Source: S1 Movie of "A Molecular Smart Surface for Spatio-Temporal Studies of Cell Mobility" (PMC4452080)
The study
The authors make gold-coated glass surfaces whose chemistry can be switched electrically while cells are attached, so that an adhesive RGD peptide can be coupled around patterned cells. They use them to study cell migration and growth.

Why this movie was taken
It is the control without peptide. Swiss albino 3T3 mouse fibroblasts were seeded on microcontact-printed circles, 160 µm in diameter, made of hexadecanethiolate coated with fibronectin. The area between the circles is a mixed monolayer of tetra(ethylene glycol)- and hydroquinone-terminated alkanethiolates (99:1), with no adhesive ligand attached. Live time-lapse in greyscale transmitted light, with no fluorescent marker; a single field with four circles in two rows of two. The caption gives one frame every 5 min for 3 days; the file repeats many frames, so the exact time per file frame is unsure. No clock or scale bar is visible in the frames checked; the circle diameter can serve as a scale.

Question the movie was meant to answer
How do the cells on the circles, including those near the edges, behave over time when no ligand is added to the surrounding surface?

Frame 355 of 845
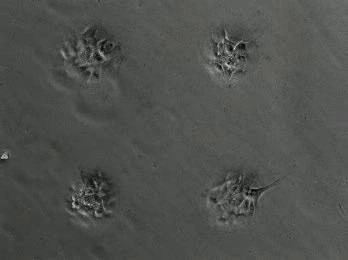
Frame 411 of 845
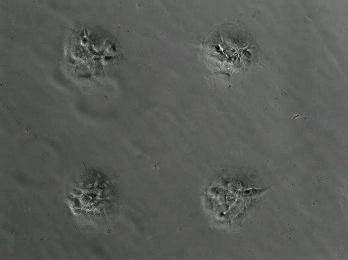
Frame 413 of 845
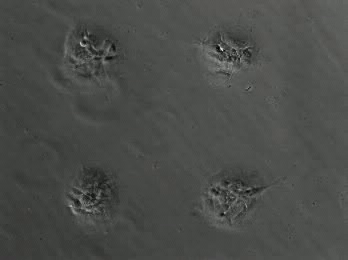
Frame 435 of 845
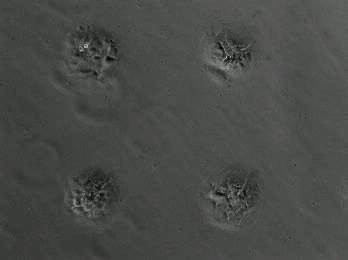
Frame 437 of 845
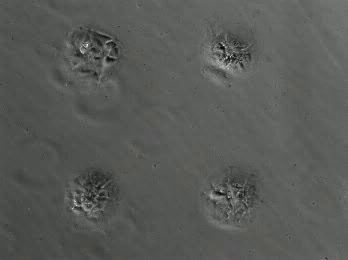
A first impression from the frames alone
Two long reaches use the same line and stop at about the same distance. Seen: a broad-based taper extends over the peptide-free surface around 338-355 and is gone by about 362. A second taper follows the same direction at 410-413, ends about 0.6 of an island diameter out, and is lost by 435. No other rim region makes a comparable repeated reach. Inference: the first attempt may have left a retraction fibre or secreted matrix that guided the second, so the cells would be slowly writing a weak path on the barrier. A fixed surface defect or a persistently polarised rim cell could also explain it.

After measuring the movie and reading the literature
Blocked fibroblasts reach repeatedly toward the same spots
On a surface meant to repel them, fibroblasts at the edge of one round island put out two long arms about 20 file frames apart that start from different rim points but converge on nearly the same spot, and arms from a neighbouring island also funnel toward one small region.

The cause cannot be settled here: there is no label for matrix or adhesions, no cell-free image, and no second no-peptide movie; the two RGD movies cannot serve. What follows is geometry and timing.

In this control, fibroblasts sit on fibronectin islands surrounded by a monolayer that should offer no hold. The first reader saw the lower-right island reach out twice along one line and suggested the first reach prepared the way for the second.

Both reaches are real. The first lengthens from about frame 335 to 359 and is lost within one kept interval. The second spans 381-415, starting earlier than stated, as a faint near-full-length strand beside a rounded cell; only later does a cell body move out along it. Distal positions agree within 3 pixels, about 7 µm. The base first lies 5 pixels away from that of reach 1, then returns to it. A surface speck stayed still, so drift is not the cause.

The rim is not unique. Reaches repeat in one sector at 3 of 4 islands. At the lower-left, nine fitted windows from frames 25 to 519 start over a 14-pixel range at the rim but pass through a 6-pixel range further out. Same-island reaches share directions more than uniform angles predict (P=0.0006, or 0.014 in the upper half), but not more than when shuffled among islands (P=0.24), which counts against island-specific memory.

Was a path left? No strand is seen in frames 361-377, and one half as strong as the later strand would have been. A fainter residue would escape. The sudden return of the strand mildly favours some anchor. At the lower-left, a strand broke at 195-203, its fragment stayed, and a strand at 485-519 reached it. That is one event; reaches at 375-399 and 467-475 did not reach the fragment, and reaches in that sector preceded it.

I favour edge sampling that catches on weakly adhesive places fixed outside the islands (about 45%), over cell-laid residue (25%) or a persistent rim cell (25%). Against my reading, no flaw is visible at the spot and it was used for only about 80 frames.

The paper already says edge cells constantly sample their surroundings yet remain confined; its figures of confined islands show no long strands. Footprints that bias return visits (PMC8257581) and fibroblast membrane tracks (PMC10431708) are known. Only the setting is new, seen at two islands.

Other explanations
1. Material left by the first reach guided the second (about 25%). For: strand 2 is near full length within about two kept frames (377-381), unlike reach 1, which grew over about 25 file frames. At the lower-left, a strand broke at 195-203, its fragment moved to about (157,166) by 237 and stayed, and a strand at 485-519 reached it: outer-segment score 2.88 and 3.56, controls at most 0.80, then 0.28 at 521-545. One event only; of the two later reach periods after that fragment settled that were weaker or nearer in time, 375-399 (0.75) and 467-475 (0.76) did not reach it. Whether the fragment is cell material or captured debris is unknown. Against: the gap stack 361-377 scores 0.59, within controls 0.54-1.21, and injected lines of 1.5-2 grey levels score 1.27-1.70, so a strand half as strong as that of 381-391 (3.24) would show (repeated independently, 0.75 with scattered ends). A fainter residue is not excluded. Reaches shared the lower-left sector before the fragment existed.
2. A persistently polarised or long-lived rim cell or its daughters (about 25%). For: a round cell at the base at 379-385; the repeat is confined to about 80 frames; late base back at the old rim point. Against: shared ends with shifted bases. Cells could not be tracked individually.
3. Coincidence within a field-wide bias (about 5%). Same-island pairs within 12 deg: 8 of 24; expected 1.6 for uniform angles (P=0.0006), 3.1 for upper-half angles (P=0.014), but 6.3 on shuffling between islands (P=0.24, against island-specific memory). Episodes were merged partly by hand.
4. Drift, splice, static optical line: rejected.

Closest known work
PMC8257581 (opened), the nearest: MDCK cells on printed fibronectin leave fibronectin and laminin footprints that draw cells back to visited areas. Same: earlier visits bias later movement. Different: epithelial cells moving on adhesive tracks, footprints stained.
PMC10431708 (opened): fibroblast membrane tracks from retraction fibres, stable for days, guide cancer cells. Different: glass, another cell type follows, no reach-retract-reach at an inert edge.
PMC4167701 (opened): filopodial adhesions mature through lamellipodial cycles of about a minute and about 1 µm on fibronectin.
PMC7614879, PMC7521479 (not opened; titles and openings): retraction fibres as memory through mitosis; relevant only if the round cell was mitotic, which was not established.
Left as new: only the setting, tethered reaches across a glycol barrier converging on common places, at 2 islands of one movie.

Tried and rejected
Drift or splice. Visible scratch on the line: none before 325 or after 445. Residual strand in the gap: none above about 1.5-2 grey levels, with injection. Island-specific direction memory: not supported, P=0.24. Detection bias as the reason for upper-half reaches: rejected for injected strands. Automatic tip tracing of reach 2 failed; fits at fixed x were used instead. Even frames are not decoded, so timing is to two file frames. Sweeping tracks near UR 400 and LL 600 in the census look like passing debris and were not counted. No matching report in the searches.

